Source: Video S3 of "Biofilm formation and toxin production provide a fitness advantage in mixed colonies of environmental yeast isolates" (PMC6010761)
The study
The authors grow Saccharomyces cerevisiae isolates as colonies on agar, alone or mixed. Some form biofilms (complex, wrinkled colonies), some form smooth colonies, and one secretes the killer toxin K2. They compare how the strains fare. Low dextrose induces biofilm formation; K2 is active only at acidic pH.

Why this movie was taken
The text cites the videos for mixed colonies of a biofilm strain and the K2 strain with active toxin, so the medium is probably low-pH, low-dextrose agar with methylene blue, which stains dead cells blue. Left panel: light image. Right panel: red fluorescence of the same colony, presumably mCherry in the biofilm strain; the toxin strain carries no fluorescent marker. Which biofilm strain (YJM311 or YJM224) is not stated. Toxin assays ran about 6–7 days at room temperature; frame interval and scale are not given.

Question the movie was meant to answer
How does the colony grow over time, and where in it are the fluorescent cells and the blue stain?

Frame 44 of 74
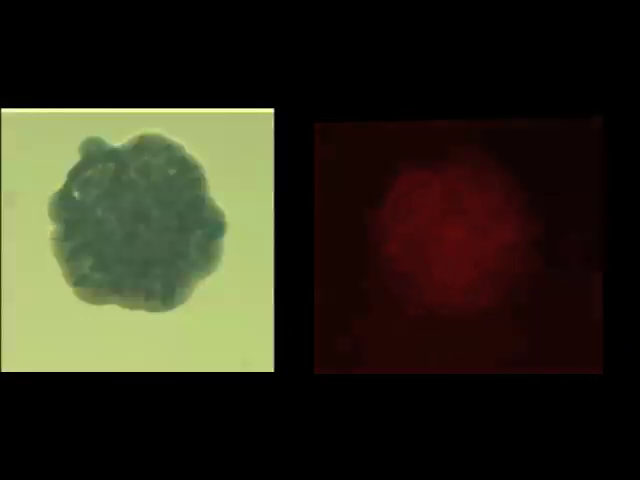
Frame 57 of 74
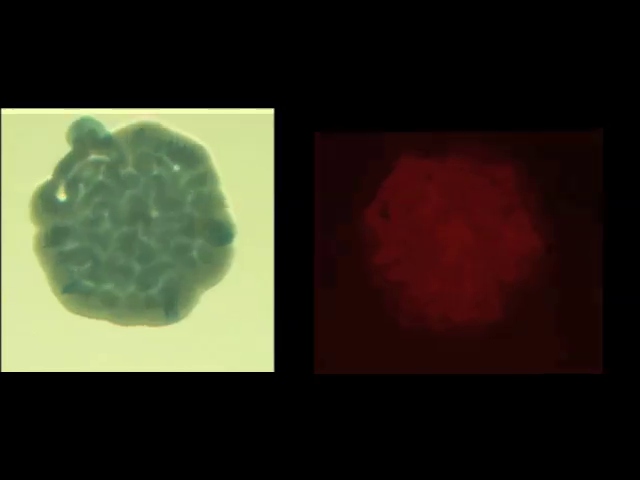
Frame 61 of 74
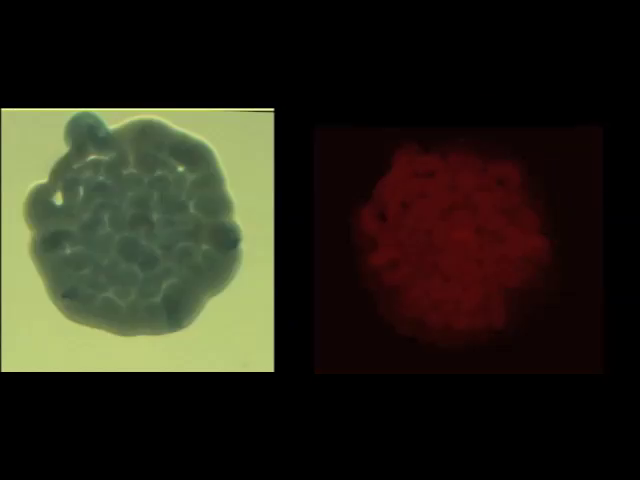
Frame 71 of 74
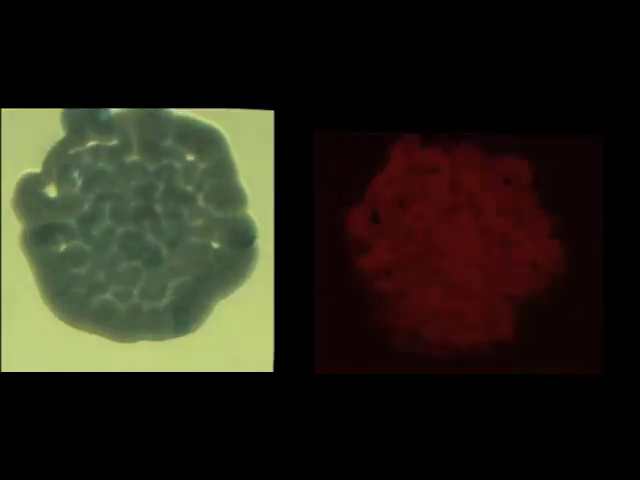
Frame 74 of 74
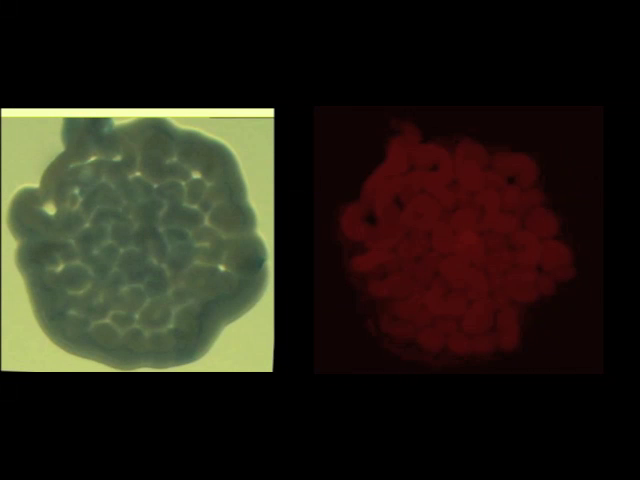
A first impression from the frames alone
An mCherry-poor sector with a sharp inner step grows from the gap left at founding. Seen: the founders left a notch here by frames 19-25. From about frame 53 the mCherry mat ends in a step here, while the rim outside it is about as dense as the brighter bottom rim. The step persists to frame 74, when it also separates folded mat from smooth rim. Known: in expanding microbial colonies, small founding differences at the edge can be amplified into sectors. Inference: unmarked toxin cells may have entered the gap and kept it as a smooth sector, so chance bare agar at seeding may decide where a killer gains ground. Dead, dim biofilm cells or loss of mCherry expression are alternatives.

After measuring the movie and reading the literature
Founding notch alone does not explain toxin rim
In the one mixed yeast colony filmed, the unlabelled rim, which the authors attribute to toxin-making yeast, is widest beside a notch left at founding, but an almost equally wide stretch grew where the founding edge was whole, so a bare gap is not needed; whether the early placement of the two strains is the cause remains open.

Tests first. The cause cannot be tested here: there is one mixed colony, no label on the toxin strain, no filmed control without active toxin and no deliberate gaps. The two other movies show single strains.

The movie is YJM224 biofilm yeast, marked with mCherry, mixed with unmarked K2 toxin yeast, imaged every 6 h for 96 h. The first reader saw a founding notch at lower right, later an mCherry-poor rim with a step there, and proposed that bare agar let the killer in.

The parts are real. At frame 14 the edge has one clear indentation, at 33-36 degrees. Once the panels are registered on their folds, the mCherry-poor rim is widest at 42 degrees: 31.5 px against a median of 17, in 6 of 6 late states wider than the bottom rim. It is as dense as the bottom rim but has less mCherry, so it is not merely thin.

The framing needs correcting. This is the widest stretch of a rim that goes nearly all round and closes only at upper left, as the authors' legend says and as their stills of other mixed colonies suggest. The step is not unusually sharp and its corner is visible by frames 23-31.

The gap is not required. Of two wide stretches, one lies at the notch and one, 29.1 px at 138 degrees, grew from an intact edge; founding outline does not predict rim width. The notch may still have helped where it was.

A substitute cause, early placement of strains, has mixed support. Early rim mCherry is low where the later rim is wide in 4 of 4 early states (r -0.45 to -0.76), also after thickness correction. But with the notch and the upper-left escape both left out, it holds in 2 of 4 (-0.47, -0.41; the others -0.16 and 0.02). The direction 180 degrees was dim early without a wide rim later, and 138 degrees was clearly dim in only 1 of 4 states. Some centre choices erase the relation. I put it at about 50%.

The principle is known: founder placement predicts the outcome in Bacillus colony biofilms, also with antagonism at low founder density (PMC9122948), and the source notes chance capture of the edge. What is left is a single yeast example with an untested cause. Filming many mixed colonies with both strains labelled would settle it.

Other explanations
1. The founding gap itself let K2 in (first reader). For: the only notch and the widest rim coincide (36 v 42 deg, 1 of 1 notch); chance of landing within 6 deg of one of two peaks about 7% (inference). Against: 1 of 2 rim peaks has no notch; founding radius does not predict rim width. Main cause about 20%; local contributor about 45%.
2. Later events (growth, killing, folding, local loss of biofilm after founding). For: early mCherry is not clearly low at 138 deg and is low at 180 deg without a wide rim. Against: lower-right corner already present at frames 23-31. About 25% as main cause.
3. Dead or dim biofilm cells. Against: the rim is no more than slightly bluer than the bottom rim (red-minus-blue OD 0.11 v 0.09 at f61; 0.14 v 0.14 at f74) and keeps growing, about 93 to 132 px. No viability test. About 5%.
4. YJM224 that lost mCherry. Against: pure YJM224 is red nearly to its edge (red/outer area 0.86, not corrected for panel scale) and wrinkled. About 4%.
5. Misregistration, compression or thickness. Against: 6 of 6 late states agree; equal optical density. About 3% for the late rim; early-frame patterns are much less safe.

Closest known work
PMC6010761 (source, opened): same colony; reports the K2 rim, the top-left exception and chance at the edge.
Nearest outside paper: PMC9122948 (Eigentler et al. 2022, opened, passages only): founder-cell placement ('access to free space') predicts structure and strain balance in Bacillus subtilis colony biofilms, and still at low founder density with local antagonism. Same principle; different organism, no killer toxin. Left as new: only a yeast killer v biofilm example, n = 1, with a tentative link.
PMC8730724 (Giometto et al. 2021, opened, passages only): killer v killer yeast, critical inoculum size; two toxins, no biofilm mat.
PMC6839403 and PMC4263361: seen in search only, not opened.

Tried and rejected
First polar test: founding radius v rim width r = -0.54 to -0.71 at f14 and f19, seemingly for the gap idea. Edge detection had failed over many directions and the f14 centre was off; redone with a fitted circle and background plane it gave r = 0.07 and 0.17. The same detector finds the visible notch (13 px), so its finding none at lower left counts. Frame 10 detection failed and is not used. An early test with mCherry radius at f23 as predictor found nothing for late mCherry radius (r = -0.04 to -0.14). The mCherry-rim link first rested on centres set by eye; 50 centre/annulus choices gave medians -0.40, -0.69, -0.64, -0.61 with some near zero; a fitted centre, thickness correction and leave-out tests followed and weakened the claim. My own earlier reading that early composition is the general cause at 70% is lowered to 50%.

